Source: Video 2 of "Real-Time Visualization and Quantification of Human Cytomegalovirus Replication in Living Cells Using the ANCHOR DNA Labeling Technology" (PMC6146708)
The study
The authors build a human cytomegalovirus (TB40-ANCHOR3) that carries an ANCH3 DNA target sequence and a gene for OR3-GFP, the protein that binds it, and use it to follow infection in living cells.

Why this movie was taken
It is part of the live description of infection, at a late stage. MRC5 human lung fibroblasts were infected at an MOI of 0.5; no drug is mentioned. Single green channel: diffuse green is unbound OR3-GFP, which spreads through nucleus and cytoplasm; bright spots are OR3-GFP gathered on ANCH3-tagged viral DNA. The paper calls the demarcated nuclear area rich in bright spots the replication compartment. Wide-field, 63x, stated as one picture every 5 min from 63 to 66 h post infection (the file's 42 frames would be slightly over 3 h). No scale bar or clock.

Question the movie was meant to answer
What happens to the shape of infected cells and to the green signal, diffuse and in spots, over these hours?

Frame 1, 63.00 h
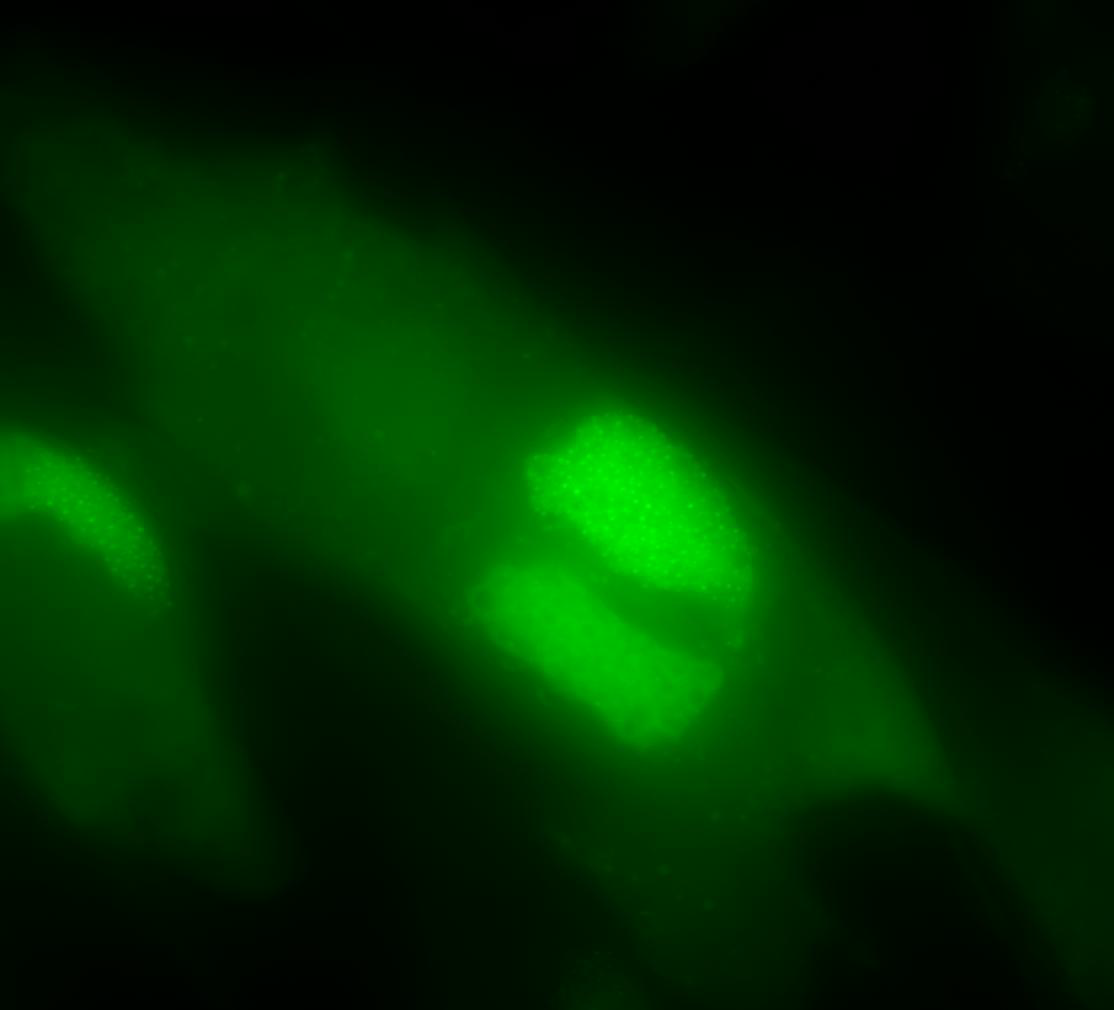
Human cytomegalovirus has taken over these fibroblasts and, at 63 h, is deep in its late phase. In HCMV infection generally, viral genomes enter the nucleus and are copied in replication compartments. New genomes are packaged into capsids there, which then leave for a cytoplasmic assembly zone beside the nucleus, where they are wrapped before release. Here the virus makes its own reporter: OR3-GFP accumulates as viral genes are expressed and clusters on ANCH3, so spots mark tagged viral DNA while the diffuse signal is unbound protein.

The central cell is still spread and elongated, with OR3-GFP filling its cytoplasm, so it probably remains intact. Its nuclear region holds two bright domains separated by a dimmer cleft. One is packed with fine spots, as expected of a replication compartment full of viral genomes; the other looks smoother, perhaps because it lies out of focus or holds more unbound protein. They could be two compartments of one nucleus, lobes of a deformed nucleus, or two nuclei. The neighbour's spot-filled nucleus is curved, perhaps bent around an assembly zone. Sparse faint dots in the cytoplasm might be exported genomes, but this frame cannot prove it.

The movie now tests whether cell shape and these two GFP pools hold.

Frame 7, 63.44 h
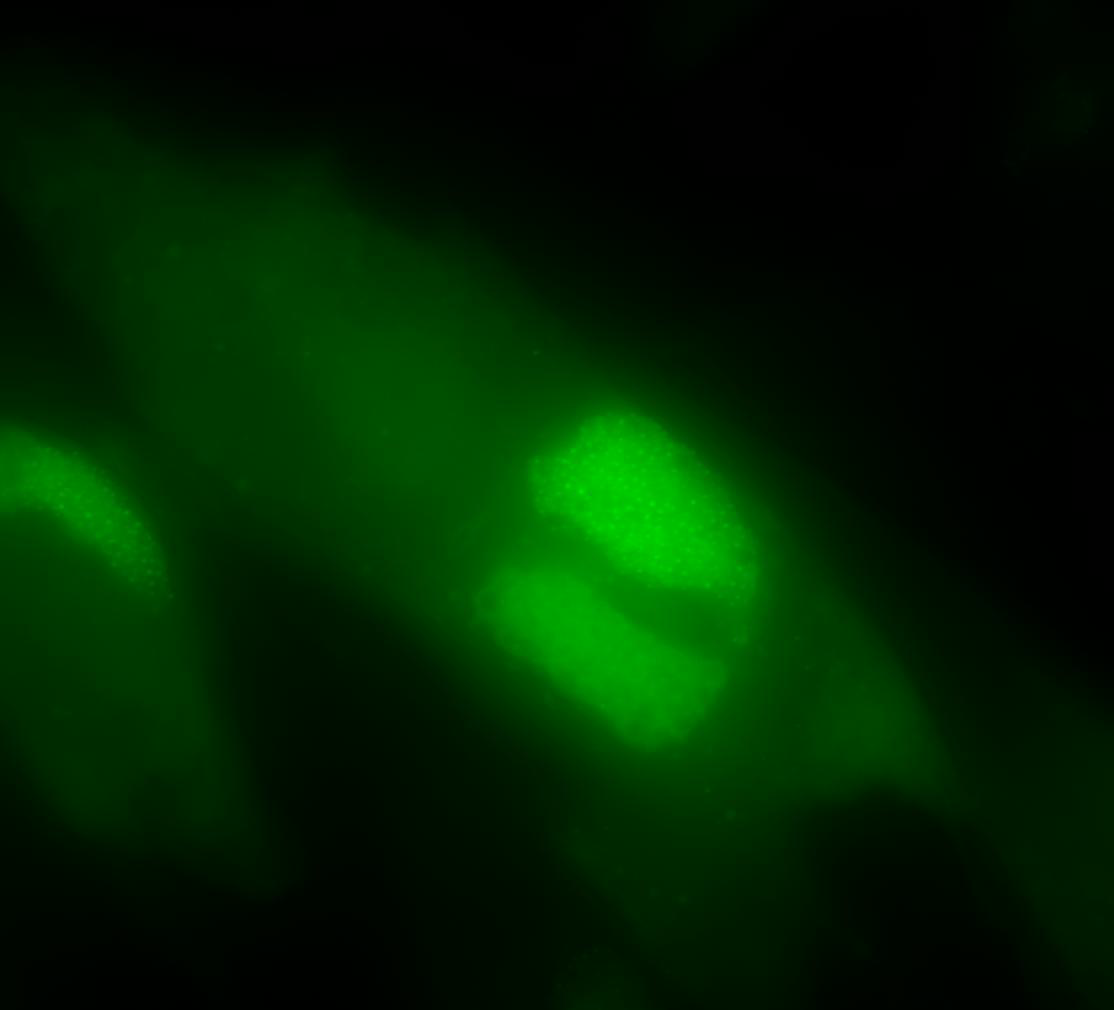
The infected cells hold steady over these 26 minutes. The central fibroblast stays spread and elongated, and its OR3-GFP neither drains from the cytoplasm nor spills out of the nuclear region, so membranes probably remain intact and lysis has not visibly begun. The slightly lower brightness now affects both cells and both GFP pools and lies within frame-to-frame fluctuation, so it says nothing about OR3-GFP production or loss.

The two nuclear domains and the cleft between them keep their outlines, which makes the cleft a stable feature rather than a passing fold. One domain remains densely spotted, so tagged genomes stay concentrated there. That does not mean replication has stopped: genome synthesis and export could balance, or change too slowly to see in so crowded a compartment. The other domain is still smooth, leaving its cause open. Sparse cytoplasmic dots differ in position between frames, which would suit mobile particles, but five-minute sampling cannot link them into tracks or show nuclear exit.

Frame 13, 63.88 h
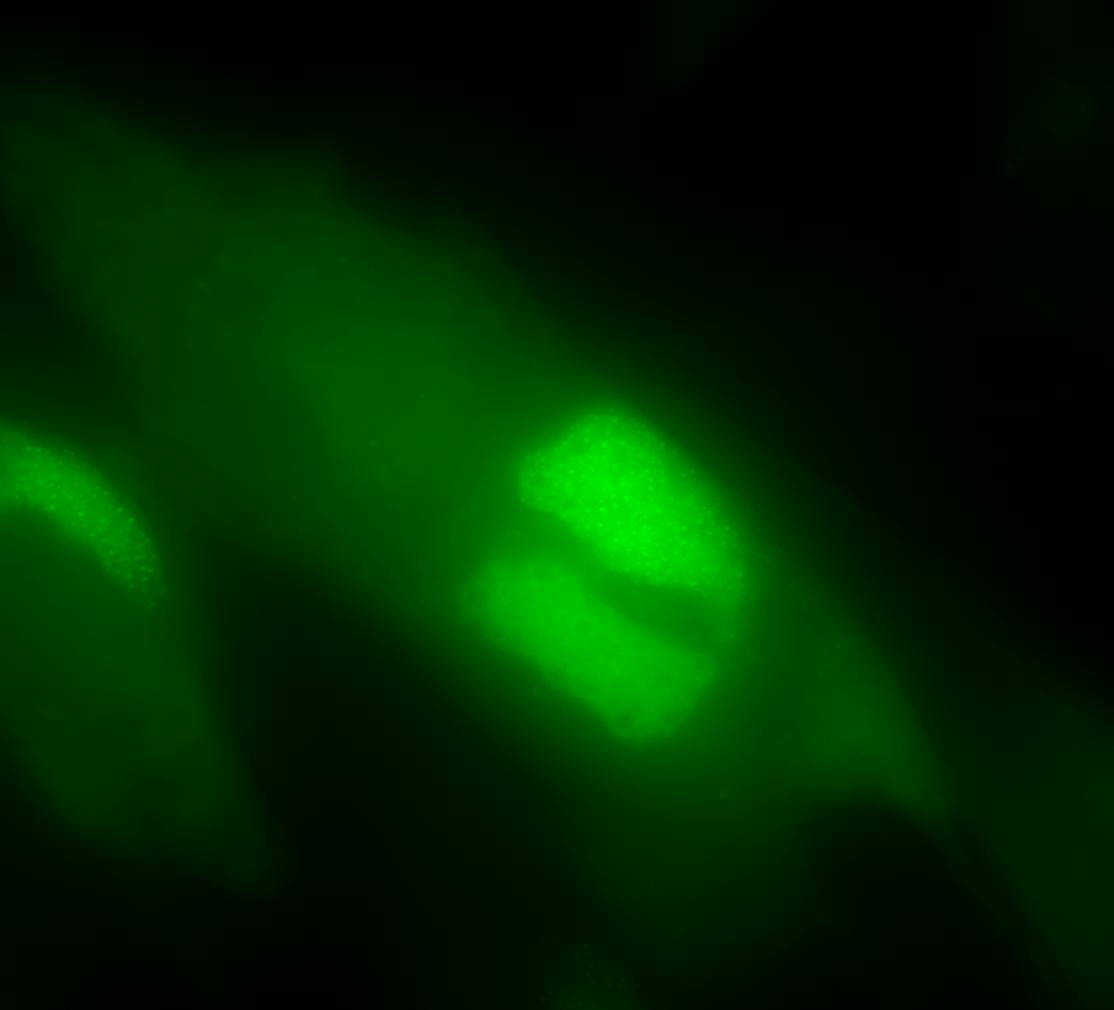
The virus-filled fibroblasts keep their late-infection organisation through another 26 minutes. The central cell neither rounds up nor retracts its tapered ends, and OR3-GFP remains in its cytoplasm, so there is still no sign of lysis. OR3-GFP looks brighter now than at 63.44 h, but it rises and falls between neighbouring frames in both cells, so this is not evidence of new synthesis.

Tagged genomes stay densely packed in one nuclear domain and in the neighbour's curved nucleus, with no visible clearing that would suggest export outrunning replication. A thin spotted rim persists around one end of the cleft, bridging the two domains along a shared oval contour. That makes one nucleus, divided into two compartments or deeply folded, more likely than two nuclei, although there is no envelope marker to settle it. From about 63.8 h the central cell's nuclear spots blur slightly and its cytoplasmic dots are harder to see, while the neighbour's spots stay sharp. This cell is therefore probably lifting or thickening a little, though a small focus change at its height could look similar. Either way, the scarcity of dots does not show that viral particles left.

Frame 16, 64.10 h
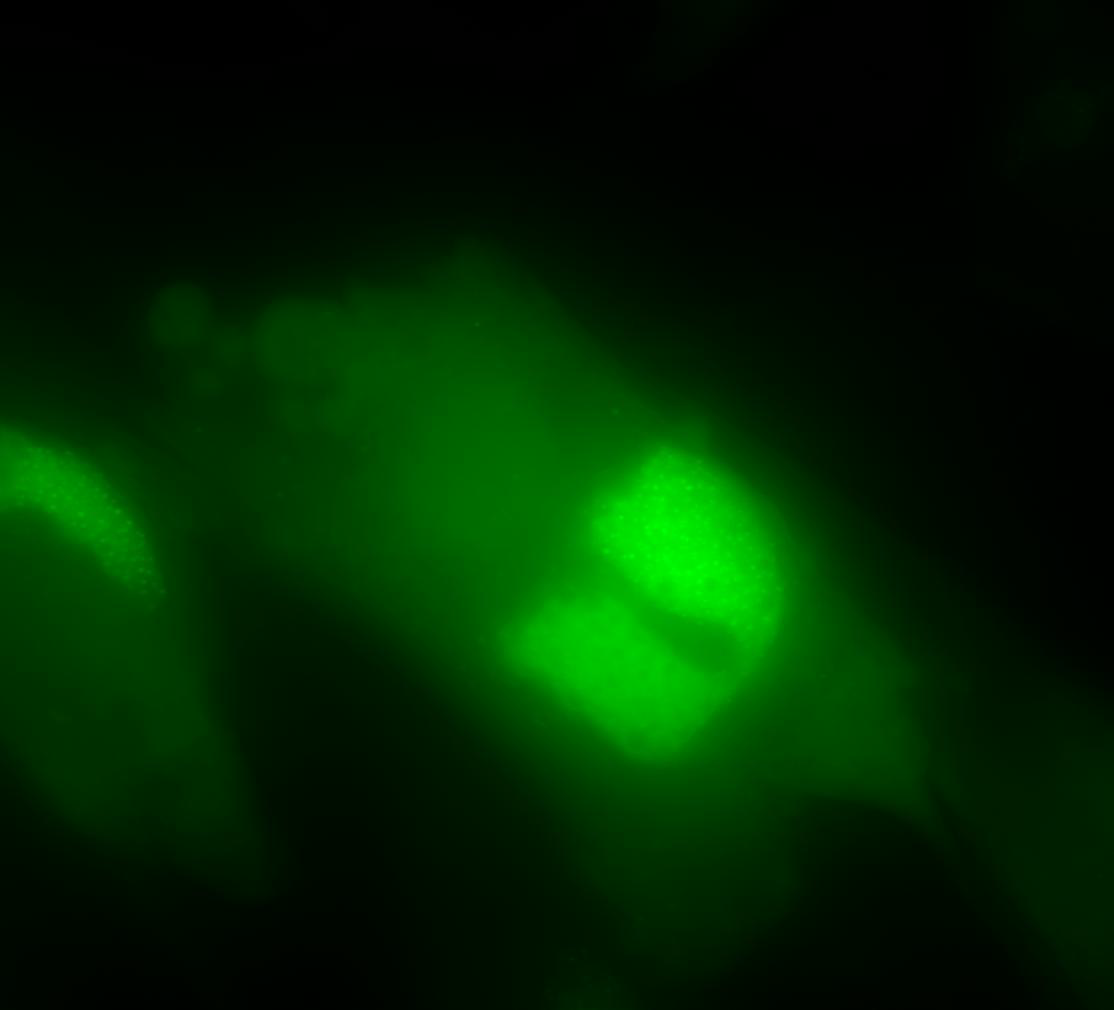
The central fibroblast has begun to collapse: its long end lets go and is drawn in toward the nucleus. The tip shortens slightly by 63.95 h, then withdraws quickly over the next ten minutes, while the neighbour stays put, so this is not stage drift. Loss of adhesions under actomyosin tension probably drives it, a common start to late cytopathic rounding. Round, OR3-GFP-filled swellings appear at the retreating edge, first one and then several. They look like blebs, where pressure lifts membrane off a weakened cortex, though some may be pinched-off fragments. The opposite end still holds.

The nucleus is pulled along and compacted: its cleft shortens and the spotted bridge around the cleft's end broadens, further favouring one folded nucleus. Tagged genomes remain confined to it, and the cytoplasm beside it brightens, probably because the cell body thickens. OR3-GFP is still retained, so this is contraction, not yet lysis.

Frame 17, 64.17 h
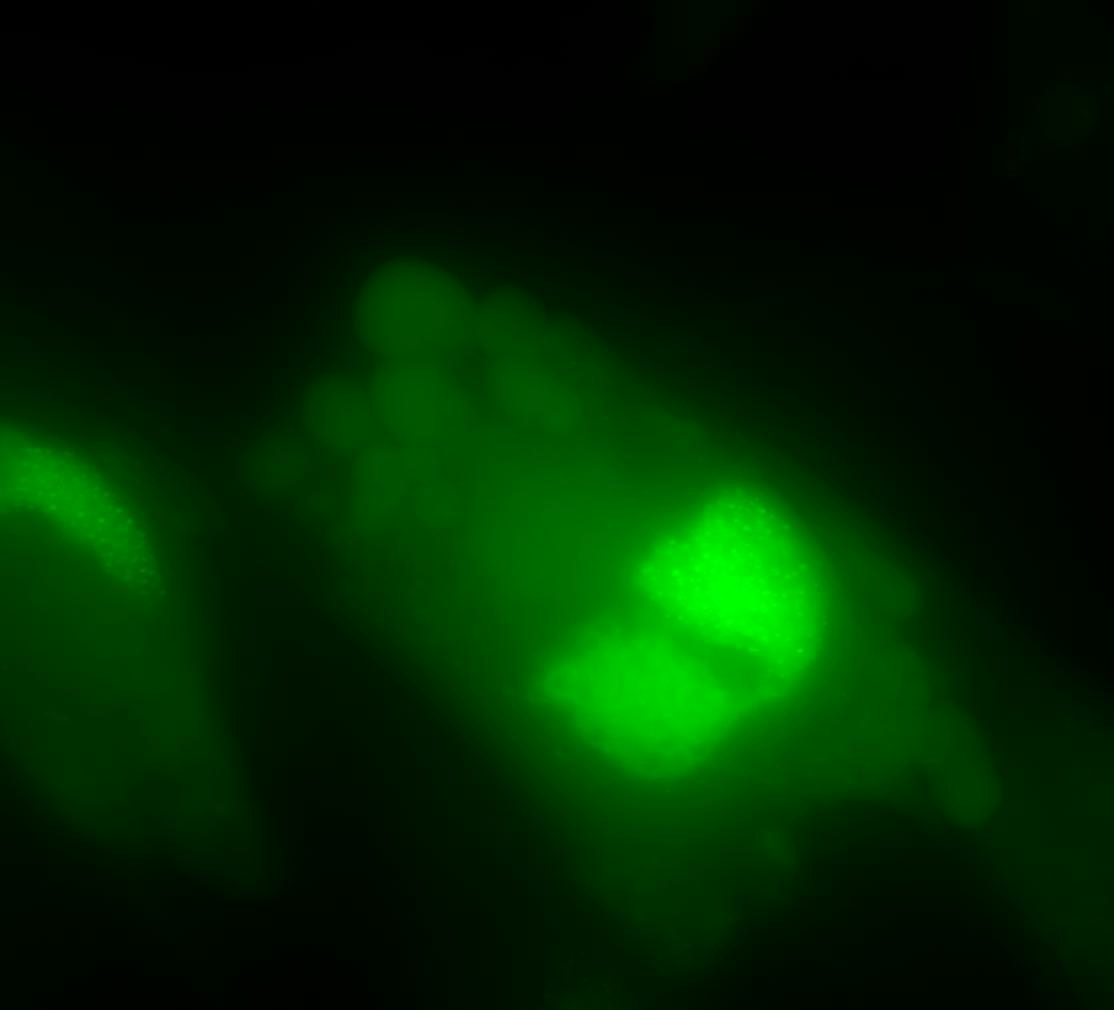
The central fibroblast is now rounding up as a whole rather than only withdrawing one end. Within about five minutes its free end pulls in further and bears a cluster of larger, smooth swellings. The outlying swelling seen before is no longer left behind, which favours blebs still joined to the cell over shed fragments. At the opposite end the thin tapered process is no longer visible, and new lobes bulge in its place, so that end has probably let go too. Blebbing at both ends suggests that cortical tension has risen, or the cortex has weakened, across the cell. This could be late viral cytopathic change or a death programme, and this reporter cannot separate the two.

The blebs hold diffuse OR3-GFP but no resolved spots, so they are filled by cytoplasm rather than nuclear contents. The nucleus shifts away from the first-retracting end, its domains crowd together and the cleft shortens. Its slight brightening probably reflects thickening, not new genomes. Tagged DNA stays inside, OR3-GFP is retained, and the neighbour is unchanged, so membranes have not visibly failed.

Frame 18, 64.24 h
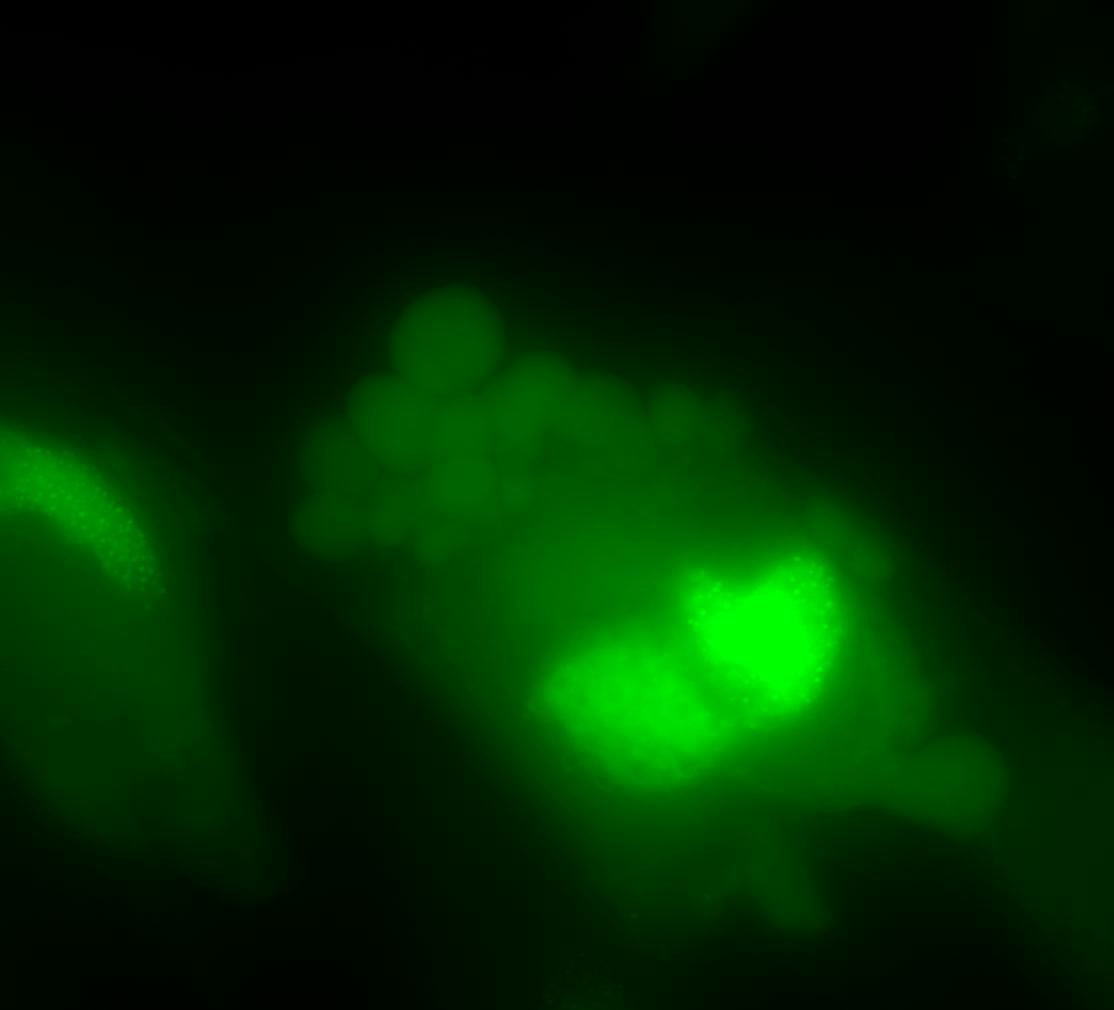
The rounding fibroblast now crushes its nucleus as well as shortening its cytoplasm. Within about five minutes the spotted domain shrinks in outline and shifts toward the opposite end. Its side facing the retracting cytoplasm buckles into a notch between two spotted horns. Contracting cytoplasm probably presses on a softened or folded envelope; apoptotic condensation is an alternative, but there is no fragmentation to support it. The domain's centre brightens strongly, which fits the same OR3-GFP and genomes stacked in a thicker body; the centre is saturated, so the lack of resolved spots there does not mean genomes were lost.

The smoother domain keeps its size but looks more mottled, hinting that it also holds tagged genomes previously out of focus. The cleft between the domains narrows further.

Blebs multiply at the retracting end and along the flank, and one at the opposite end swells into a rounded bulb. They still carry diffuse OR3-GFP without resolved spots, so nuclear contents have not visibly spilled and the cell is not yet emptying. The neighbour remains unchanged.

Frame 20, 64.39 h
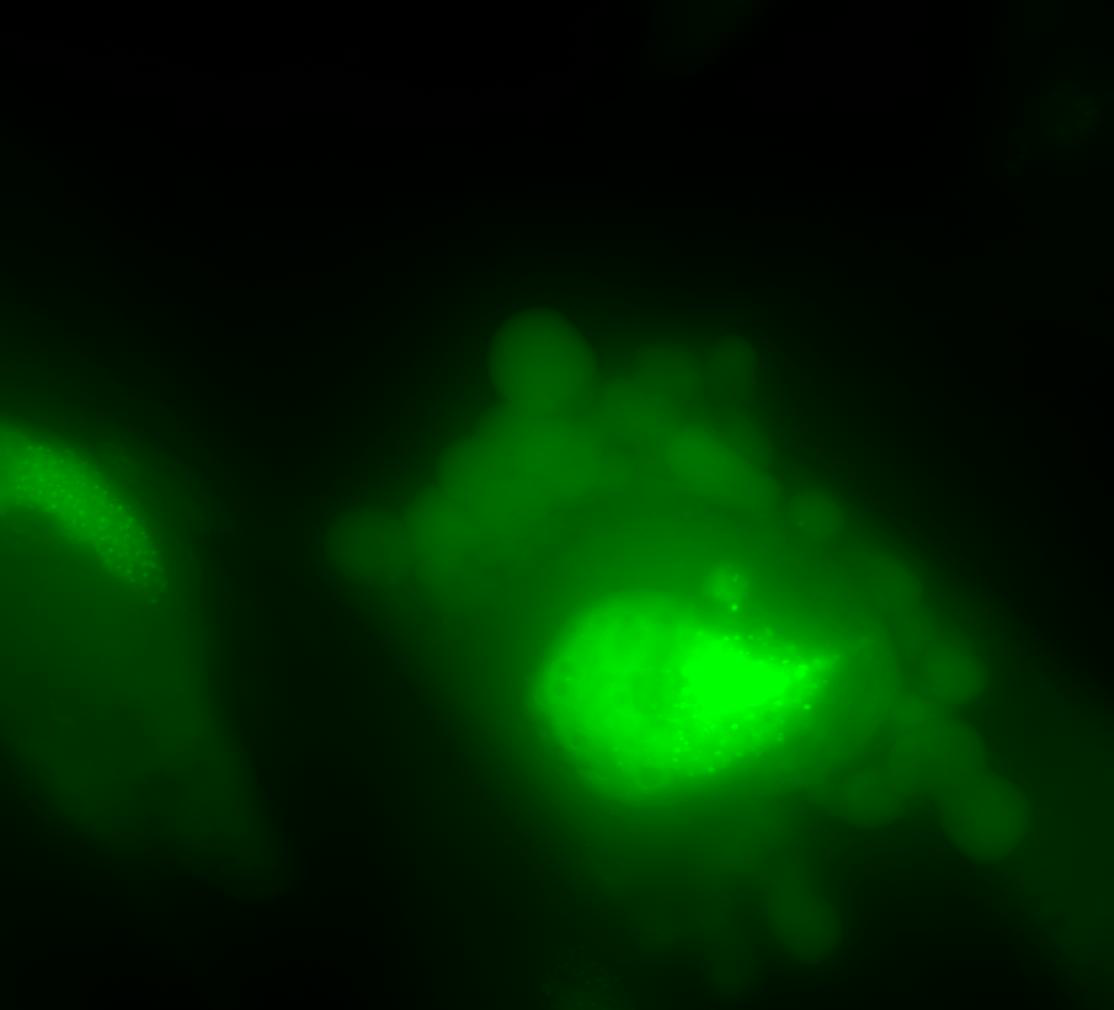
The collapsing fibroblast now folds its two nuclear domains into one compact mass, and a little tagged material seems to be left outside it. Over about ten minutes the spotted domain is pressed against the smoother one. One of its horns thins while the other draws out to a point, and by 64.39 h the cleft is only a faint dim patch inside a teardrop-shaped nucleus. This strengthens the single folded nucleus reading, although overlap in a thickening cell could look similar. The smoother domain now shows a few spots, so it probably holds tagged genomes too.

Where the thinned horn had been, a small rounded body with bright spots sits apart from the nucleus. It is probably a pinched-off or herniated nuclear lobe, perhaps still joined out of focus. That weakens the earlier point that no fragmentation was visible, but one body does not establish apoptosis.

The blebs shift and reshape as the cell shortens, and multiply at the opposite end. They keep OR3-GFP without resolved spots, so lysis is still not evident. The neighbour is unchanged.

